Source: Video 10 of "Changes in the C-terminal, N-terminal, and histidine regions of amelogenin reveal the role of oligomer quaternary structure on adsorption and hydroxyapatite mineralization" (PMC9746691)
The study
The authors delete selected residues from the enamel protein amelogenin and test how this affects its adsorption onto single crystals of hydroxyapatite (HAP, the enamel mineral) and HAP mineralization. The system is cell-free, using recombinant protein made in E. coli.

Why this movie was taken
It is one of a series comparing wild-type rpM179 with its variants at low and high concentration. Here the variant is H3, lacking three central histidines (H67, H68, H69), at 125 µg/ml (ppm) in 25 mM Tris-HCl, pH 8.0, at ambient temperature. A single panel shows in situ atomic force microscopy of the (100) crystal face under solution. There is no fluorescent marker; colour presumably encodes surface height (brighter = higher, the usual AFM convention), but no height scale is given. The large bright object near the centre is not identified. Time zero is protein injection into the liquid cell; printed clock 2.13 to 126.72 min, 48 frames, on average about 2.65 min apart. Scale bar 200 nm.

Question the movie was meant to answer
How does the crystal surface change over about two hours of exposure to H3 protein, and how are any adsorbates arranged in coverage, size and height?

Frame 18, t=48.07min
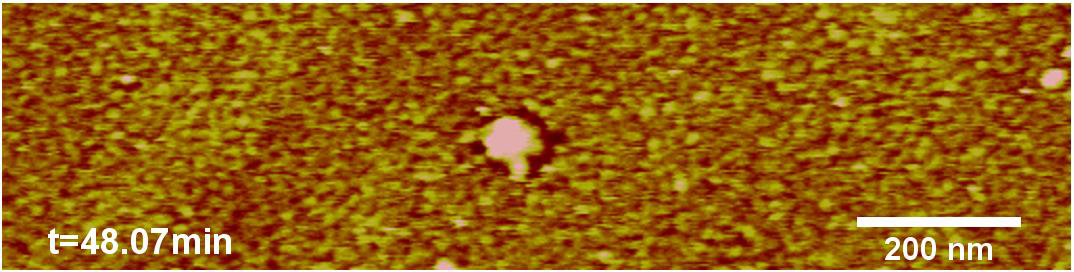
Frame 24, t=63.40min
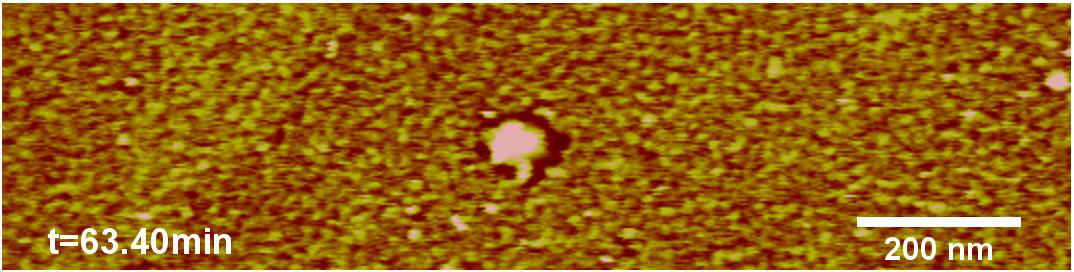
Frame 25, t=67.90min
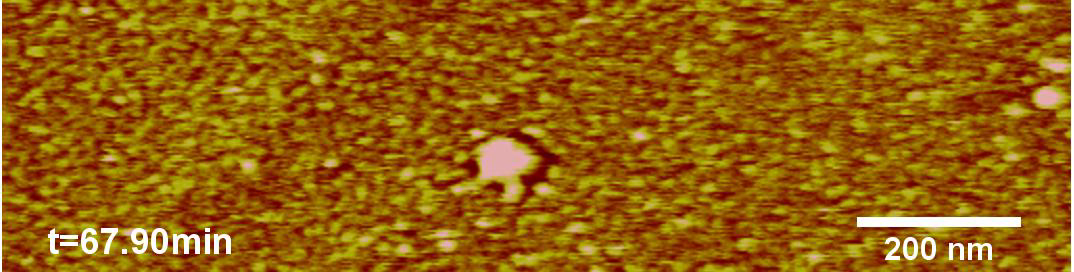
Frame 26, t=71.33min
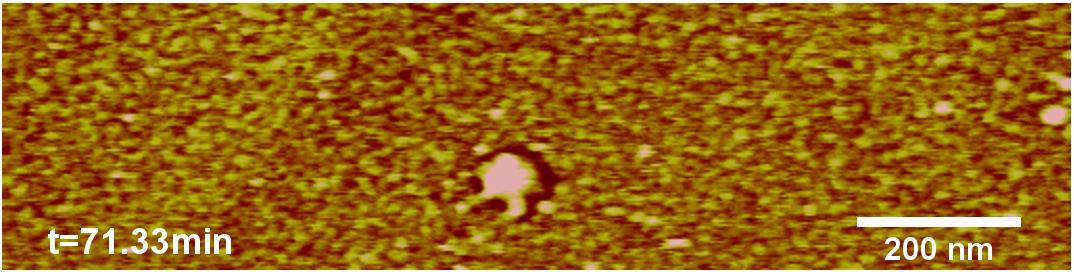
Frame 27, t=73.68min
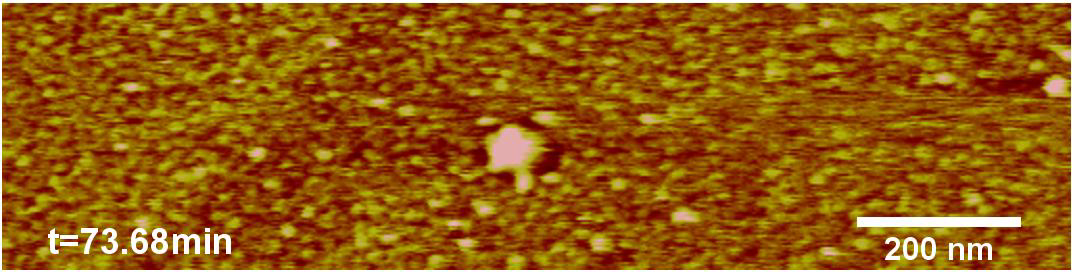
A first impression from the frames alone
A second, slow accumulation of taller grains starts about half an hour after the first film is full. Frames: the face is fully granular by 13.43 min and stays that way. Scattered taller grains then build up from about 10 in the tracked 0.26 µm² (43 min) to about 45 (76 min) and 50-66 after 99 min, then level off. They appear at different times, and most keep their spacing to neighbours. Established: amelogenin self-assembles, so protein-protein addition on a bound layer is plausible. Inference: single H3 assemblies lodge on the film or in its defects. The lag suggests the film must first change (mature, or expose sticky sites), or that larger assemblies form slowly in solution. The levelling suggests a limited number of sites or a balance of gains and losses.

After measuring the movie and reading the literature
Sparse second protein layer, already described in paper
In one movie, scattered taller protein grains slowly collect on top of a finished first coat of an enamel protein on a crystal; the source paper already reports and plots this as second-layer adsorption, and the half-hour delay depends on where the height cutoff is set.

First, what could not be tested. There is one H3 movie at this concentration, with no protein-free rinse and no unscanned area, so growth driven by the tip and dependence on dissolved protein remain open.

When H3 amelogenin at 125 ppm meets the hydroxyapatite face, the face is fully granular within about a quarter of an hour. Taller grains then accumulate. In a fixed 0.25 µm2 area, blind counting gives 5 at 43 min, 43 at 99 and 57 at 122 min, and a background-relative threshold rises too. From 97 min on, 418 of 578 grains are found again in the next frame; earlier it is only 205 of 348, and displaced controls give about 3-14%. Footprint stays near 9.5 nm from 84 to 122 min and spacing is close to random. In the 32 of 57 sites that could be aligned, height rises within at most about eight frames, though cutoff alignment exaggerates the jump. Arrival of oligomers on the film fits this, but the mechanism is inferred.

The timing claims are weaker. The onset slides from 12 to 51 min as the cutoff is raised, and counts already rise between 13 and 48 min at five of six cutoffs. A sigmoid does fit best at cutoff 430, so a slow start is real there, but film contrast also drifts. Grain number roughly levels after 97 min, while area keeps creeping up unless the odd last frame is included. Film maturation or slow assembly in solution is not needed to explain a lag that moves with the cutoff.

Other movies: at roughly equal height excess, three of four other 125 ppm movies (H8, H2, Delta) build dense overlayers; wild type shows bumps but no build-up. H3 at 15.6 ppm never completes a film.

The source paper already reports this: a nearly complete monolayer followed by a second layer, small for H3. Figure 3B plots the H3 curve, about 1% or less to 20 min and flat near 4.5% from about 97 min. Figure S3D shows frames of this very movie as second-layer formation. Figure S4 gives second-layer heights for H8 and wild type only; Figures 2, 6 and S2 add nothing on the H3 second layer. The nearest other paper opened, on S-layer proteins, describes reorganisation within one layer.

Conclusion: a genuine, published second layer. What is added is only counts and the warning that the sharp lag depends on the cutoff.

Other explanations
(1) Tip or contrast change makes film grains look taller (10% as main cause). For: film contrast rises, last frame looks different and its coverage drops, onset is cutoff-dependent. Against: re-found positions and rise with a background-relative threshold.
(2) In-place maturation or stacking of first-layer grains (5-10%). For: sites keep rising from 462 to 535 after appearing. Against: ramps of 16 or more frames fit poorly. A rise within about 20 min is not excluded.
(3) Tip-driven deposition (below 10%). Not testable: no unscanned area. M179, also scanned for two hours, shows no build-up (0 of 1), a weak argument because it is another protein.
(4) Slow formation of larger assemblies in solution. Inferred only: the supplement gives H3 nanospheres of 12 nm with no significant change with concentration and no time course; footprint does not grow between 84 and 122 min.

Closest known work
PMC9746691 (opened; the source): same movie and phenomenon, coverage plotted in Fig. 3B. Left as new: only grain counts, re-finding rates and the cutoff dependence of the onset. PMC5343934 (opened): S-layer protein adsorbs within 5 min and then crystallises over about 2 h; same fast-then-slow timing, but reorganisation within one layer, not addition of a second. Tao et al. 2019, cited as origin of the rpM179 data, was not opened (a guessed id, PMC6628663, was not in the open collection). PMC3184955 (not opened; abstract opening only): amelogenin nanosphere structure, no overlayer mentioned there.

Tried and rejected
Noise as the source of tall grains (rejected by re-finding against displaced controls). Colour-cutoff artefact for the rise (rejected by relative threshold) but not for the onset. Clustering (spacing close to random). Slow ramp of 16 or more frames at each site (disfavoured). Comparing movies at one raw colour cutoff was unfair because of 10 and 15 nm scales, so it was replaced by a check. The area scale and landmark positions in a check were wrong (white border taken as scale bar and landmark; its exclusion disk therefore sometimes missed the large object), so its areas are discarded and its counts are used only for trend; scale redone from the 200 nm bar at about 165 px in a check.

